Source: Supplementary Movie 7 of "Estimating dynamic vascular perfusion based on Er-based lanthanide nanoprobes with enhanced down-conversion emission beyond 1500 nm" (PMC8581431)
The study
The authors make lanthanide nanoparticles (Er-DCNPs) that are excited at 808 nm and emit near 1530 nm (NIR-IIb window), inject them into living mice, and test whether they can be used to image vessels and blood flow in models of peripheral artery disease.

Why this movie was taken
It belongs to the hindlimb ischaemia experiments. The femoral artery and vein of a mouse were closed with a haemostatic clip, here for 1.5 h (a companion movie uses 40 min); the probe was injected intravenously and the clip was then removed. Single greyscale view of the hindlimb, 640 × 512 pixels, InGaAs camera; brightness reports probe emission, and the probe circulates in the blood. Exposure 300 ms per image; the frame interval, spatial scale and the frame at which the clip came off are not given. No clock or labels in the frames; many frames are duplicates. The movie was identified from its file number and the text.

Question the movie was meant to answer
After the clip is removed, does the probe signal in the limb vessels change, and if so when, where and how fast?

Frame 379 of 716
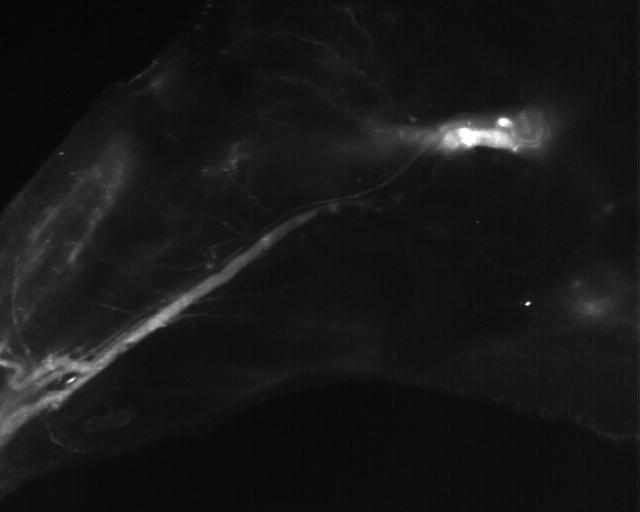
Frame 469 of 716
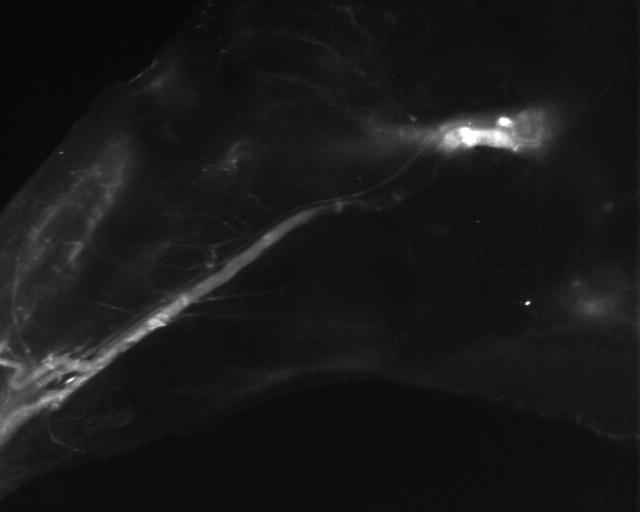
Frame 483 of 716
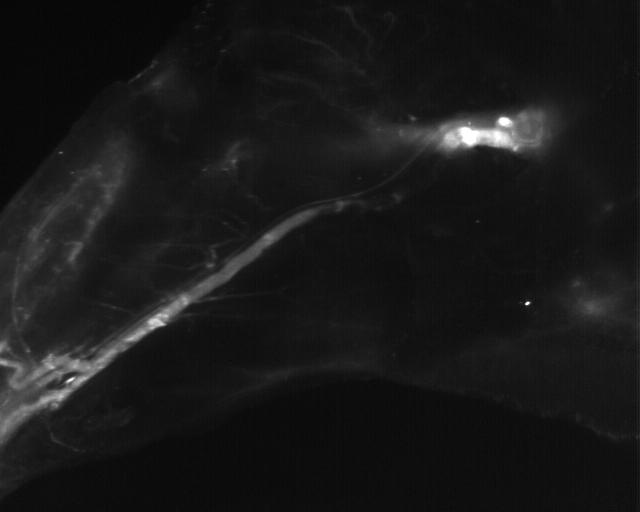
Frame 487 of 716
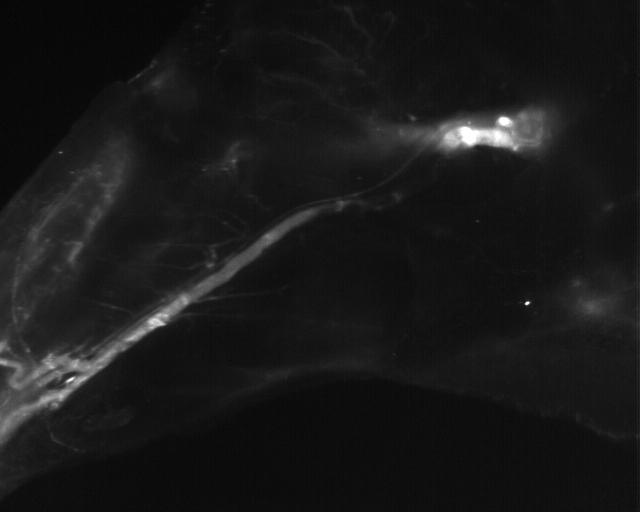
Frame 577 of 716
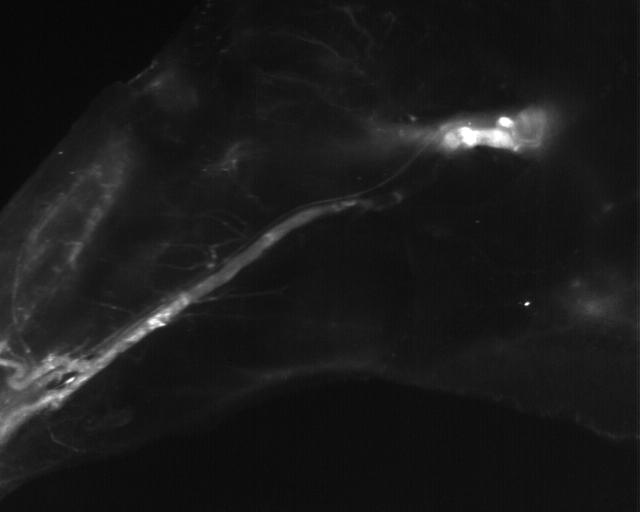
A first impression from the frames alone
A stationary, sharp-edged bright deposit grows inside the flowing vein. Seen: a compact, angular bright patch becomes distinct in the venous column from about 368-429, then brightens and stays fixed to the end while streaks pass it. Blood on the thigh side is evenly dimmer. The notes record fixed spots and the brightness step, but not the gradual growth at one site. Inference: labelled material may be accumulating at a wall or valve pocket, as adherent leukocytes or platelets carrying probe, an early thrombus, or trapped plasma. Valve pockets are known sites of venous thrombosis at low flow, and ischaemia makes endothelium adhesive. If it is a forming plug, it could help explain the progressive slowing of drainage.

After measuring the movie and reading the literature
Tracer builds up at one vein spot
In one mouse leg vein refilling slowly after unclamping, one small fixed spot kept getting brighter than the blood just upstream and downstream of it; what holds the tracer there (a valve pocket, a side branch or an early clot) was not tested, and the only similar spot in another movie lies inside a deliberately clotted vessel segment.

What cannot be said comes first. The cause was not tested: no cell, platelet or fibrin label, no depth, no flushing, no heparin group, and one vein in one movie. The only counterpart in another movie is confounded.

What is seen is solid. After 1.5 h of clipping, labelled blood returns slowly up the main leg vessel from foot to thigh. Scanning that vessel in equal windows before clipping sets in, 1 of 14, 1 of 12 and 1 of 10 windows outgrew both neighbours by at least 15%, and each time it was the patch. At frame 140 it is no brighter than its flanks; the excess reaches +19 grey levels by frame 260, +34 by 420 and +78 by 700, with frame noise near 1. The near-distal column rises less, and the proximal column dims late. The site is stable to about half a pixel. Growth begins around frames 150-200, not 368. From Figure S15 timestamps (4 s between sites a and b, about 18 frames by the front) I infer roughly 0.2 s per file frame, so about two minutes of build-up.

'Deposit' and 'plug' go further than the pixels. The patch brightens and sharpens without spreading. A dilution band passed through at frames 300-340, so the lumen was open then. Later flow there could not be measured. Sites at the distal confluence also brighten.

I tend towards a pocket or recess in which probe-rich blood, or particles and cells carrying probe, are held. The notched outline fits a valve or tributary mouth, but only in one projection. Against plain pooling, the patch ends brighter than any nearby upstream lumen (253 against 184, with clipping). A late-filling branch seen end-on, or an early clot, would explain this too.

The movie 4 result needs narrowing. A segment proximal to the confluence brightens from 112 to 238, but it is graded, passing the both-flanks test in 0 of 10 narrow and 1 of 7 wide windows, and it lies inside the authors' FeCl3 'thrombosis' box, where Figure 5 plots the brightening as clot lysis. It cannot show that anatomy alone is responsible. Movie 6 is saturated; movie 5 shows steady pockets without growth.

For movie 7 the paper gives only front speed and vessel width. The nearest work opened shows platelets collecting at valve leaflets within a minute in a chip. What is left is one in vivo example of a known kind of event, with unknown content.

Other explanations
1. Early thrombus, or platelet/leukocyte deposit carrying probe (about 0.23). For: brighter than its supply, low flow after ischaemia; the movie 4 counterpart is in a vessel segment injured by FeCl3. Against: no spreading, lumen open at frames 300-340, no label; the paper treats clotted vessel as dark and brightening as lysis.
2. Perforating or tributary vessel seen end-on and filling late, which adds path length (about 0.20). For: lower-wall spur, nearby side branches, no spreading; also explains exceeding the upstream column. Against: visible side branches are much dimmer. Not excluded in one projection.
3. Unlabelled inflow diluting the vein downstream (about 0.08 alone; contributes). For: proximal column falls 96 to 79. Against: the patch itself doubles and outgrows the distal side too.
4. Display, drift or saturation artefact (about 0.04). Against: stable registration, the scan uses frames before clipping, and the neighbour falls while the patch rises.
5. Material left by the bright particle that passes beside the site at about frames 187-199, close to onset. Against: it travels on and lodges near (71,380), probably in the companion artery. Coincidence not excluded; included in rival 1.

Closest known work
Nearest opened: PMC10174463 (passages). Vein-on-a-chip with valves: platelets collect at leaflet tips within 1 min, and in pockets after histamine. Same: focal build-up at a fixed venous feature in minutes. Differs: in vitro, labelled platelets, valve known. Left as new here: one in vivo limb example with an untargeted NIR-IIb probe, cause unknown.
PMC11797557 (opened, passages): valve-pocket-like flow makes VWF-platelet tangles that recruit neutrophils in fluidic devices; states that valve pockets are the nidus of leg vein thrombosis. Differs: no limb, no nanoprobe.
PMC2599752 (opened, passages): injected quantum dots caused lung vessel thrombosis in mice, abolished by heparin. Differs: lung, high dose, other particle.
PMC8581431 (opened; source): same movie, front speed and width only.
PMC9563174 (opened, introduction only returned): thrombus-targeted NIR-II particles. PMC10613240 (abstract only): fibrin-targeted photoacoustic probe.
Eight searches of open PubMed Central titles and abstracts found no report of this build-up; that is weak evidence of absence.

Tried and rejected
Drift or refocus: rejected. Proportional brightening of the whole column: rejected. Only brightening site in the limb: rejected, confluence sites brighten too. Spreading plug: not seen. Plug slowing the drainage: not tested, flow at the patch unresolved. Movie 4 as an independent repeat proving anatomy: my first reading, withdrawn after Figure 5 and the window scan. Drift correction of movie 4 failed after about frame 290, so only frames before 270 were used. A second movie 4 spot near the trunk (144 to 250) was not used. Onset at 368: replaced by about 150-200.

